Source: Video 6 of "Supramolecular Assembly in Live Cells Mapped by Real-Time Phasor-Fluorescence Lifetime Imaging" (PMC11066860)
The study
The authors designed a fluorescent peptide, 1·TAT, carrying a TAT sequence for cell uptake and a chemical switch triggered by hydrogen peroxide. The switched product is designed to self-assemble. They use fluorescence lifetime imaging with phasor analysis (phasor-FLIM) to follow the peptide's state in living cells.

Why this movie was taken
It is part of the time-lapse series on live MDA-MB-231 human breast cancer cells treated with 1·TAT (25 µM in the matching figure; not stated for this file). It is a single panel, apparently the wider view of the series. The fluorescence comes from the peptide itself. Colour reports lifetime: in the paper's cell-free calibration red is long lifetime (free molecules) and blue is short lifetime (assembled peptide). Green is not defined in the text; it is probably intermediate. The printed clock runs from 00:00:00 to about 04:06:37 (h:min:s). The scale bar is unlabelled; it is 20 µm in the matching figure, unconfirmed here.

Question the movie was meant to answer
Does the peptide's lifetime change over time, where and when, does the appearance of the cells change, and do individual cells differ?

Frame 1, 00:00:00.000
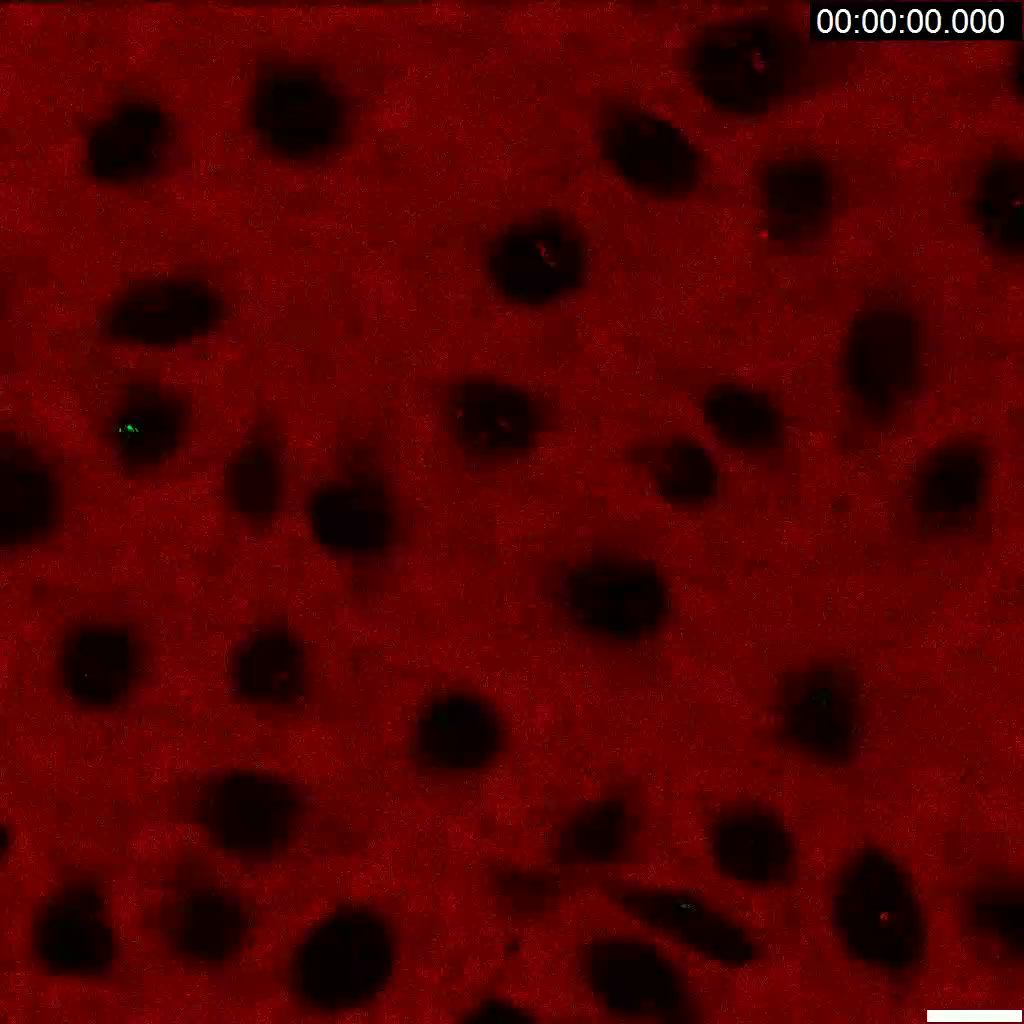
These MDA-MB-231 breast cancer cells sit in medium containing 1·TAT, a peptide that fluoresces itself and whose fluorescence lifetime reports its state. The plasma membrane separates two chemical environments: outside, the peptide should stay unswitched and free, while inside, hydrogen peroxide made by mitochondria and oxidases could trigger the switch. TAT is a cationic sequence that in other work binds cell-surface glycosaminoglycans and enters by endocytosis or, at higher doses, directly across the membrane. The product is then designed to assemble, which in the cell-free calibration shortens the lifetime. The experiment asks whether that happens in living cells, when, and equally in all of them.

At time zero nearly all the peptide is still outside and free. The medium glows evenly with long lifetime, and the cells stand out as dark round, oval or occasionally elongated profiles because their membranes keep the peptide out. A handful of cells already hold small puncta, most of long lifetime, probably peptide in early endosomes or bound at the surface. One cell has a spot of probably intermediate lifetime, which might be early assembly, a crowded vesicle or autofluorescence. No cell interior is broadly filled, so uptake has barely begun and assembled peptide is not evident.

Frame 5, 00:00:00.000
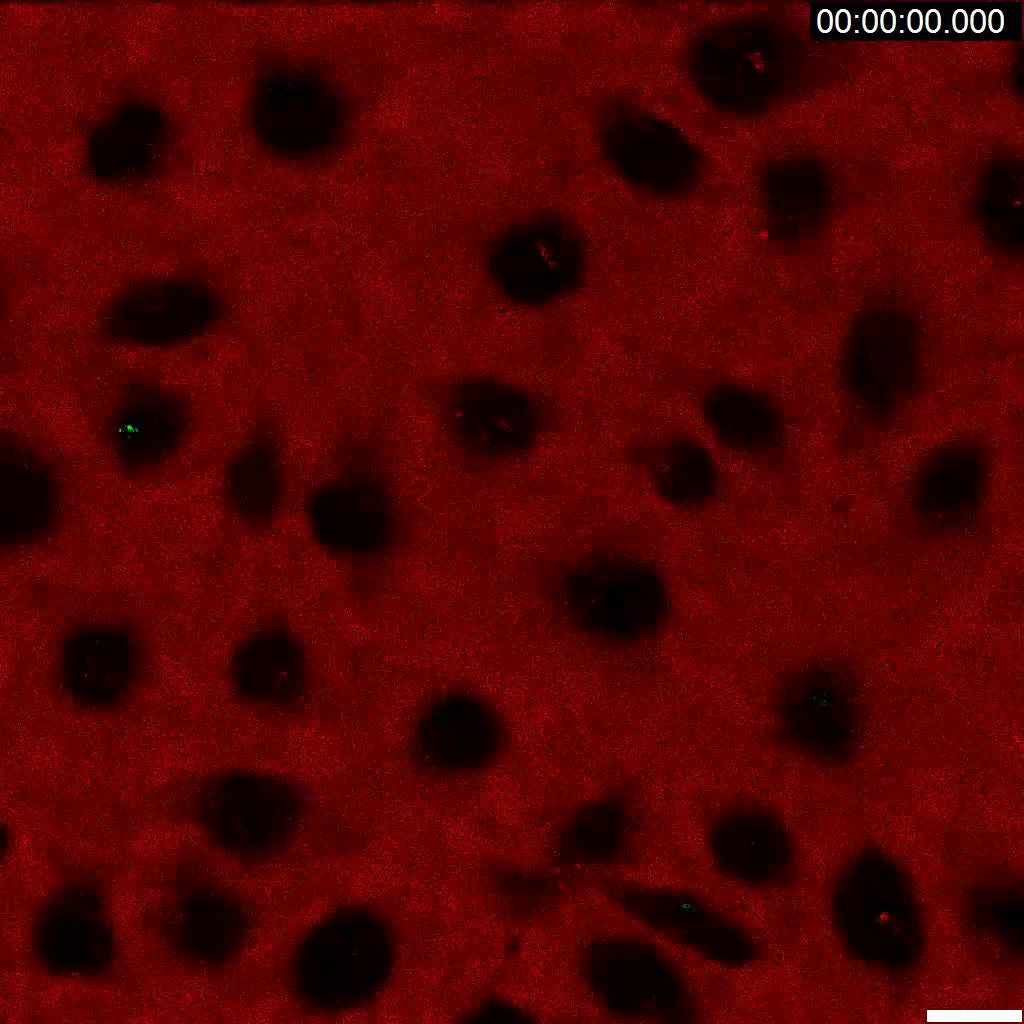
The cells have not changed: the clock still reads 00:00:00.000, so this is the same starting state. The peptide outside still has a long lifetime, every cell still excludes it, and each cell keeps its shape and position. The puncta stay in the same places, and the slightly crisper detail comes from video encoding, so it should not be read as uptake.

The sharper view does correct the earlier count of one cell with a spot of probably intermediate lifetime. The elongated cell has a faint one too, and a rounder cell above it probably does as well. The cells therefore differ slightly from the start, perhaps in how much peptide they have already trapped in vesicles or in their own autofluorescence. Spots this small and dim, already present at the first time point, cannot show that hydrogen peroxide has triggered the switch. They are a baseline against which later lifetime shortening can be judged.

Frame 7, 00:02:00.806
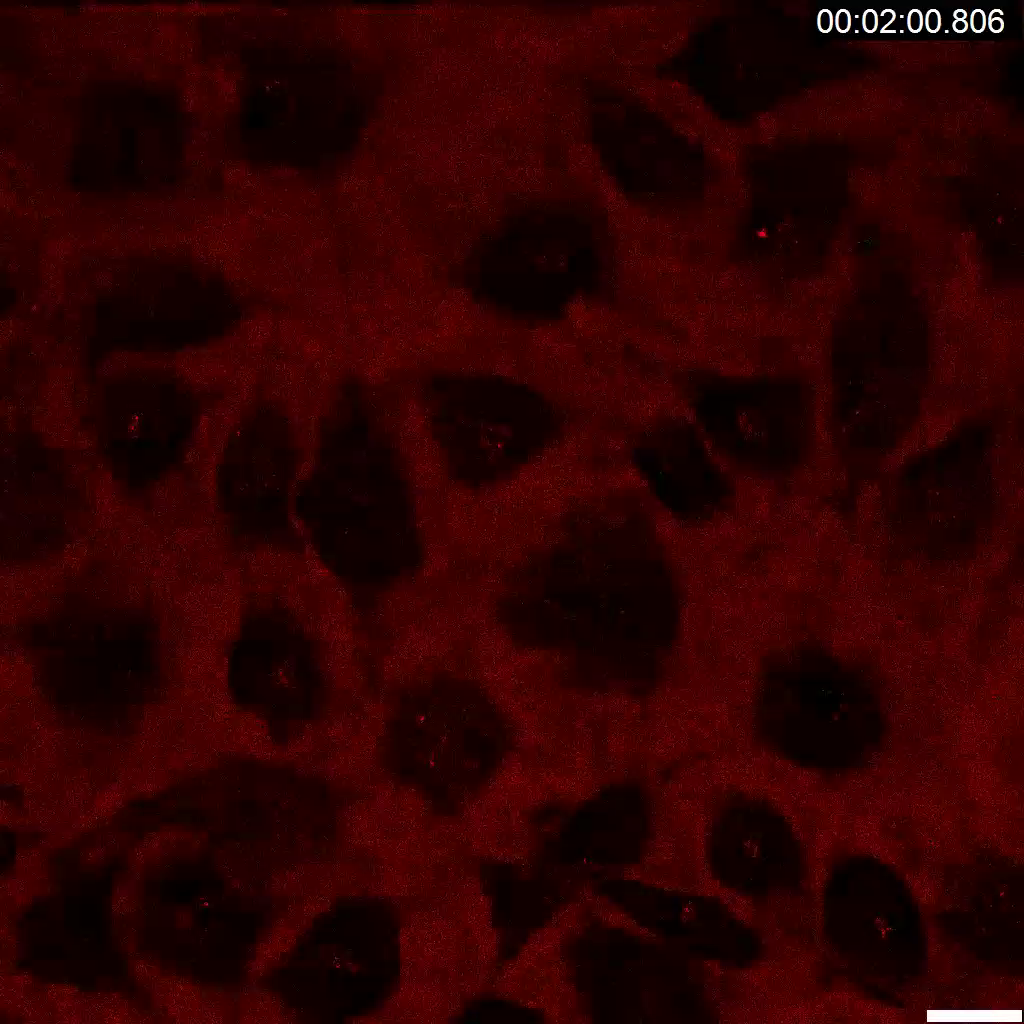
The cells probably now hold a little more peptide in vesicles, still in the free, long-lifetime state. More of them show small clusters of long-lifetime puncta, often near the middle of the cell, where endosomes commonly gather around the nucleus. TAT-driven endocytosis could deliver peptide there within minutes, but the interiors remain dark, so little has reached the cytosol.

The cells' broader, more angular footprints are unlikely to be real spreading: nearly all enlarge together in two minutes while the medium dims, as expected if focus dropped toward the coverslip, where adherent cells are widest. Refocusing could also expose puncta that were already present, and one cell at the top loses its earlier ones, so uptake cannot be measured from this pair.

The clearest intermediate-lifetime spot now reads as long, which weakens the earlier suggestion of early assembly. Autofluorescence outshone by incoming free peptide, or a different vesicle in focus, fits better. No short-lifetime, assembled peptide is evident.

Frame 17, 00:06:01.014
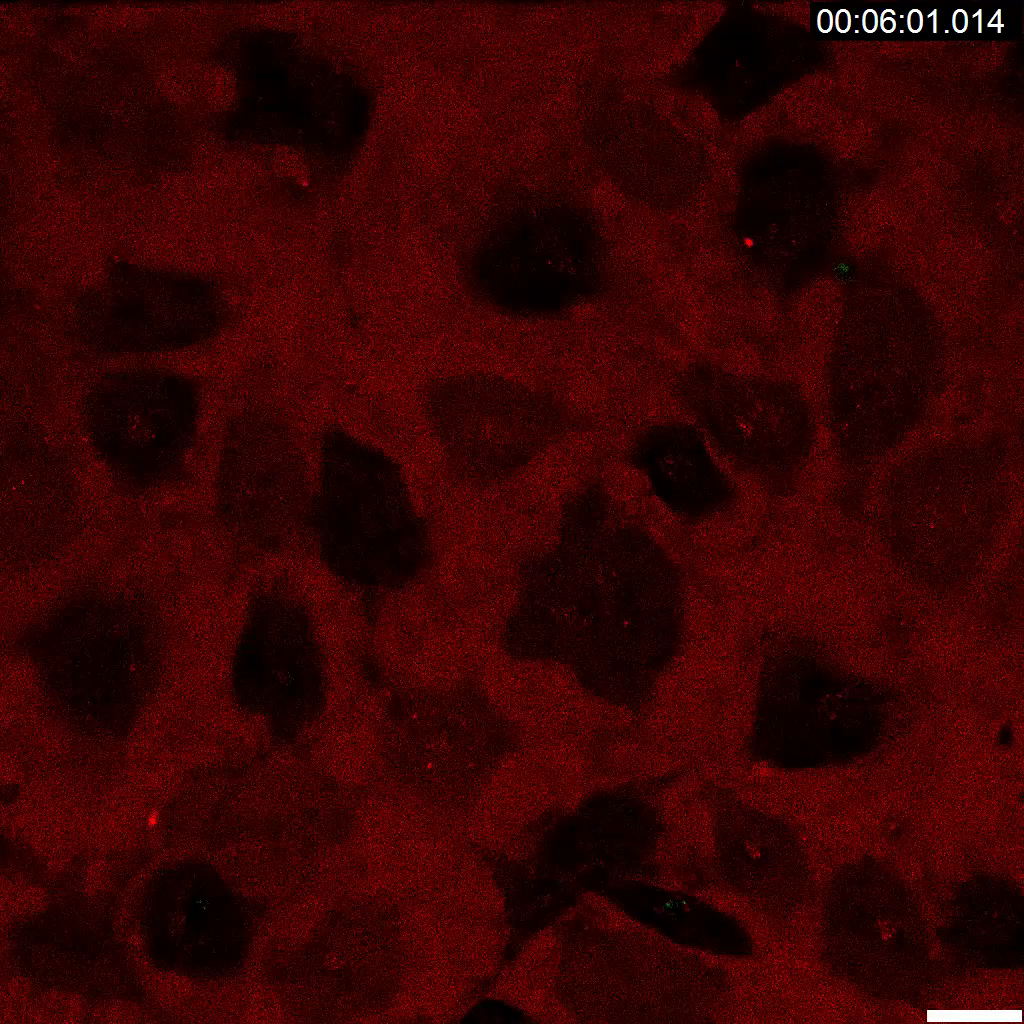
The cells are diverging: some probably now contain dilute free peptide, while others still exclude it. The oval cell on the right, its neighbour below and several along the bottom now show diffuse long-lifetime signal across their whole profiles, at about 60 to 80% of the medium's brightness. Close neighbours stay at about 20%. Direct passage across the membrane, reported for a TAT-bearing peptide as diffuse cytosolic signal in some cells beside others with vesicles only (PMC8639150), could fill cells this quickly and unevenly. However, the medium has brightened too, so a rise in focus above the flatter cells would look similar; filling that persists would favour entry.

Vesicular uptake shows no general gain, because several central clusters have faded. Bright long-lifetime spots at two cell borders may be peptide concentrated on the membrane.

The elongated cell again shows probably intermediate-lifetime puncta, as does a spot beside the oval cell. Their return makes my idea that incoming peptide outshone them less likely than a focus change. No short-lifetime assembly is evident.

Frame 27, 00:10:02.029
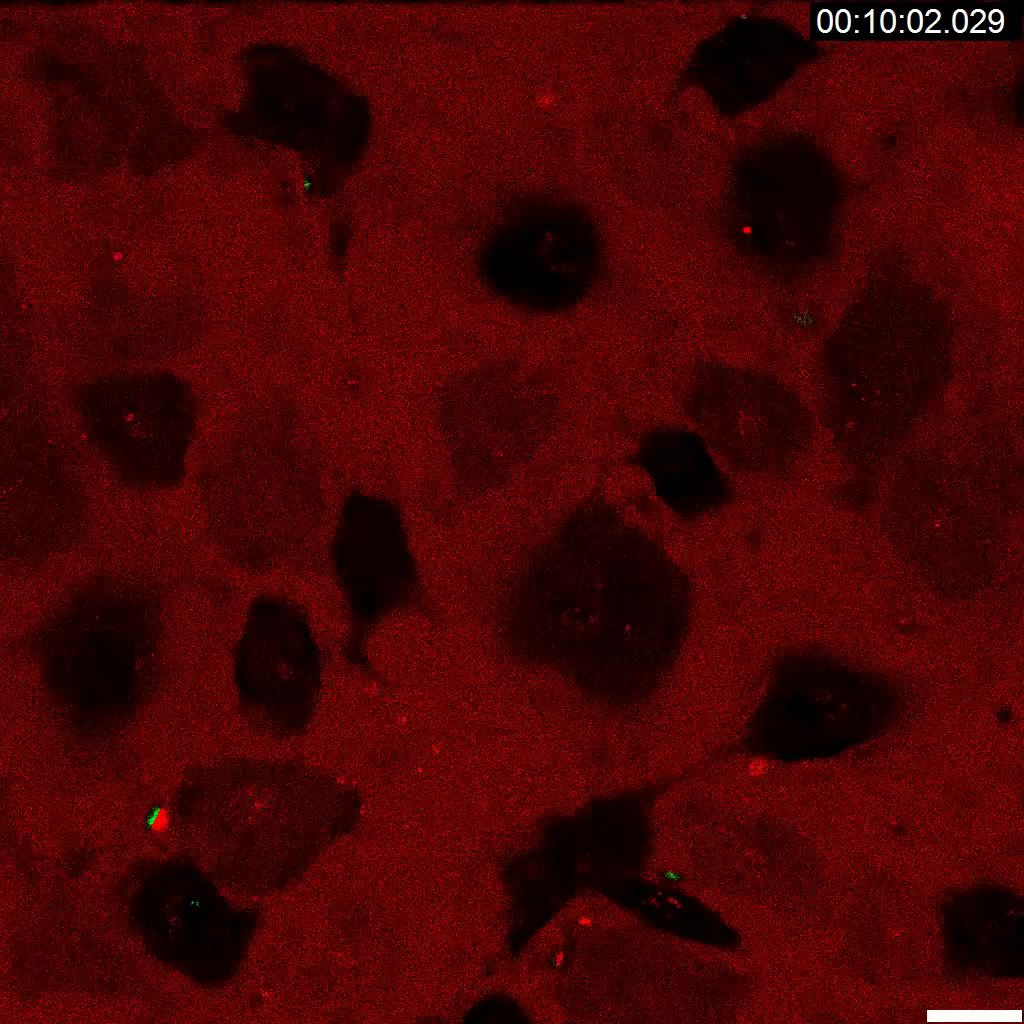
Free peptide is probably entering some cells. A cell at the right edge is already about 20% brighter than the medium, which a focal plane passing above it could not produce. Several flat cells in the lower half reach the medium's level, including one below the centre that lost its puncta, while the nearly black cells stay near a tenth of it. Filling therefore looks likelier than before for these, although focus could still blend some flat cells into the bath. The right-hand oval cell instead dims from about 60 to 50% of the medium, so its earlier signal was not simple progressive entry. The large central cell's rounder outline may reflect focus.

Peptide is also collecting at several cell borders, and one deposit no longer reads as purely free. Beside a broad cell at lower left, a long-lifetime spot gained a probably intermediate-lifetime part by about eight minutes and enlarged by ten. The spot under the upper-left cell changes from long to intermediate lifetime, while another, beside the angular cell at lower right, grows but stays long. Cationic TAT could concentrate peptide on membranes or debris, where crowding or early assembly might shorten lifetime. The location does not show that hydrogen peroxide inside the cell caused it. No short-lifetime peptide is evident.

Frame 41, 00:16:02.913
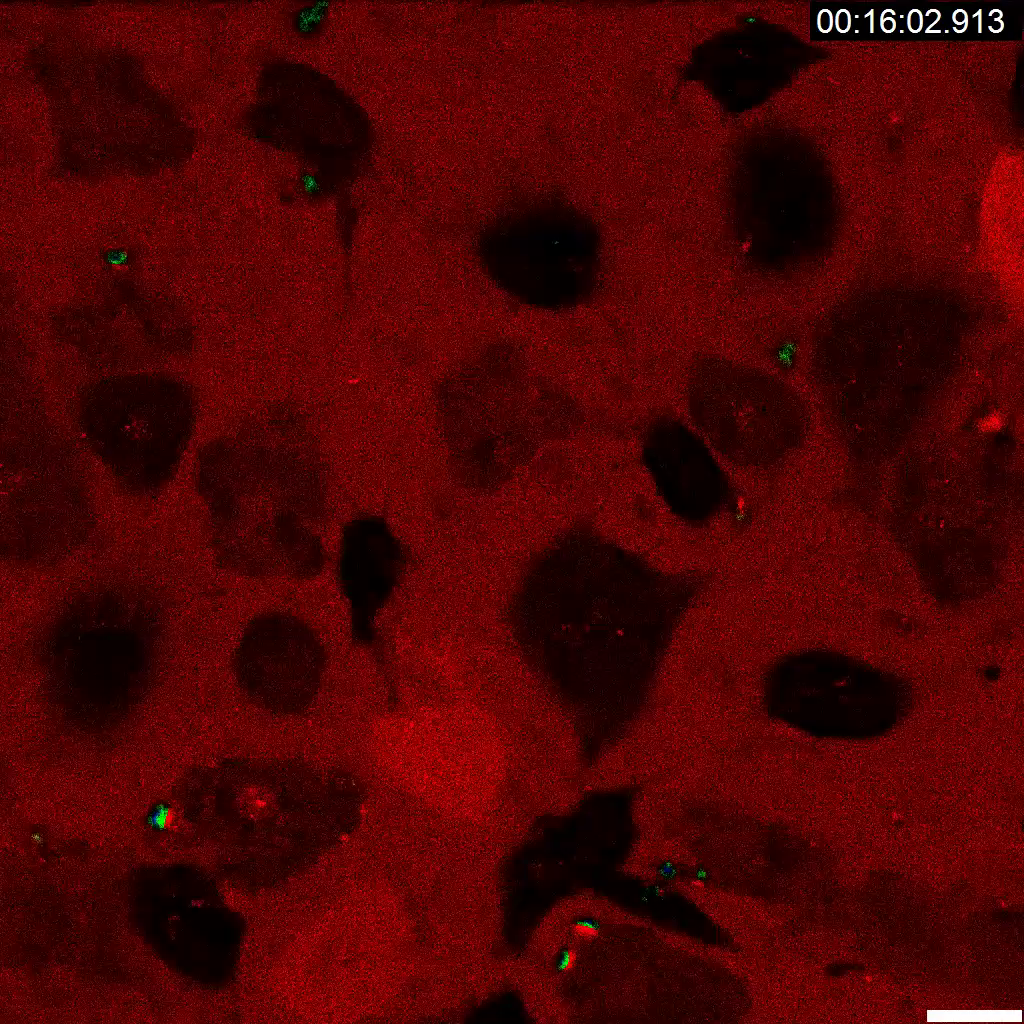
Some cells have taken up peptide throughout their interior. Two flat cells in the lower half and one at the right edge become visibly brighter than the medium, by about 1.4, 1.15 and 1.7 times at 14 to 16 minutes. Focus cannot easily raise a cell above its bath, so peptide has probably entered and bound inside, perhaps to nucleic acids, which attract cationic TAT. Membrane damage could also admit it. The nearly black cell in the lower-right corner fades over the same interval, from about a tenth to 60% of the medium, while other cells still exclude peptide. The filled cells keep a long lifetime, so entry precedes any detectable assembly there.

Border deposits change differently: several gain intermediate-lifetime parts, and three now include tiny short-lifetime areas, the first possible assembly. Crowding, or photon pile-up in bright spots, could also shorten the lifetime.

The angular lower-right cell loses its thin extension and becomes oval, probably by retraction, while the large central cell tapers downward.

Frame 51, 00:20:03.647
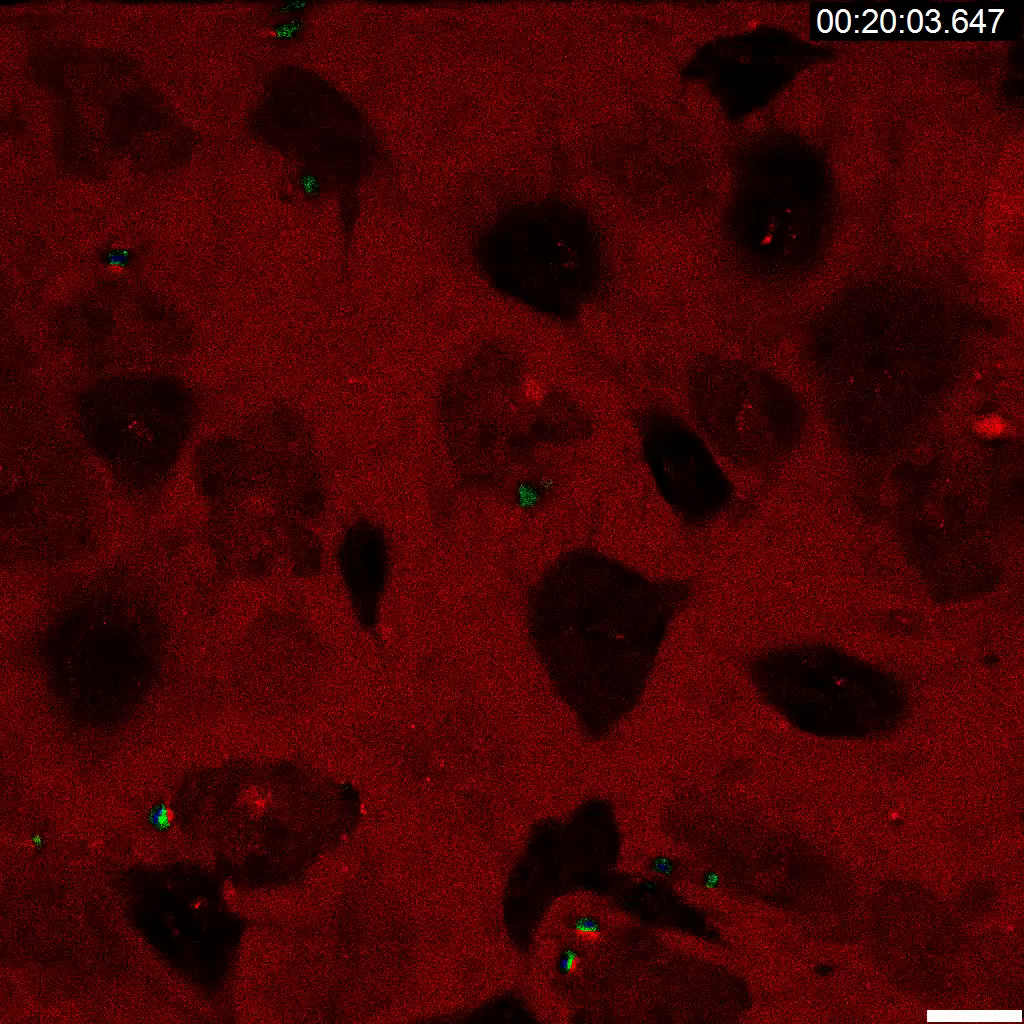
The filled cells lose their extra peptide, so their excess is transient. The two lower cells decline from 16 minutes and fall to about 80 to 90% of the medium by 20, while the one at the right edge peaks at about 1.8 times the medium near 18 and is still 1.4 times at 20. That stagger argues against a shared focus shift alone. Leakage through damaged membranes is likely, perhaps carrying binding partners away, though detachment is possible, and my suggestion that peptide was stably bound inside now looks weaker. A small round cell left of the large central cell rises steadily from below half of the medium to nearly match it while close neighbours stay dark, probably because its barrier is failing too. The lower-right corner cell keeps filling toward the medium's level.

Long-lifetime puncta become prominent in the upper-right oval cell, consistent with endosomal loading.

Short-lifetime areas expand in several border deposits. In at least three, the long-lifetime side faces the adjacent cell, which does not favour a trigger diffusing out of it; uneven packing or optics could produce the layers. An intermediate-lifetime clump appears below a central cell and shifts position, so it is loosely attached.

The small elongated cell loses its tail, probably by retraction.

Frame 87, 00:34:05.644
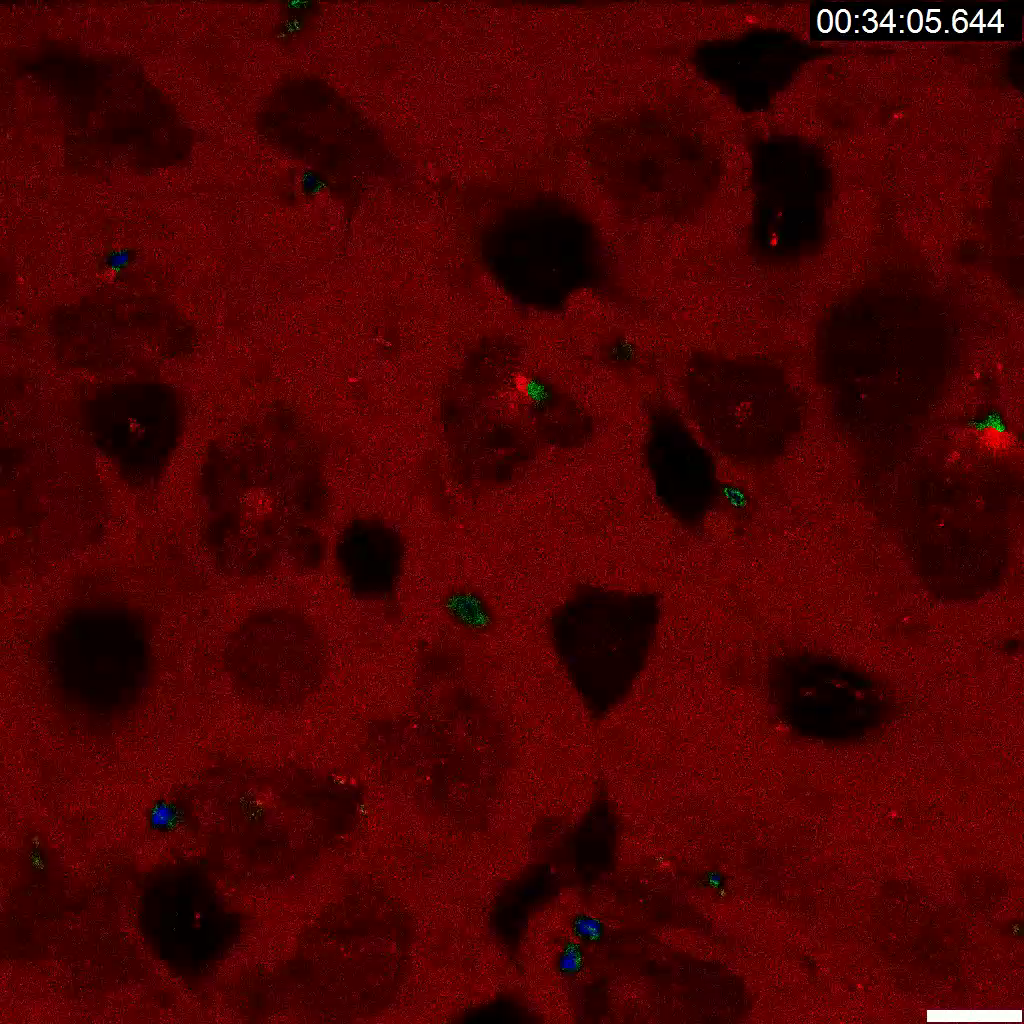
Peptide inside some pale, flat cells is gathering into one compact patch per cell, and the first of these are leaving the free state. In the cell above the large central one, a long-lifetime patch near the middle, visible from about 20 minutes, gains an intermediate-lifetime part by about 32. A similar patch in the broad lower-left cell turns mixed only at 34, too recently to be sure, and one in a pale cell further left stays long. A single central body suggests a nuclear or perinuclear store, where crowding or partial assembly could shorten lifetime.

Border deposits are further along. Those beside the broad lower-left cell, at upper left and along the bottom now have mostly short-lifetime cores, while the one at the right edge only begins to gain intermediate-lifetime parts. Each matures on its own schedule, though photon pile-up remains possible. The loose clump drifts away below its original cell, its lifetime alternating.

Cells also keep filling one at a time. The lower-right corner cell exceeds the medium by about half at 30 to 32 minutes, then falls below it by 34. The elongated bottom cell pales between about 22 and 30, through entry or retraction. The small round cell settles near 70% of the medium, well above its starting level, so its barrier probably did not recover.

The large central cell shrinks and the small elongated cell rounds, probably by contraction and loss of adhesion.

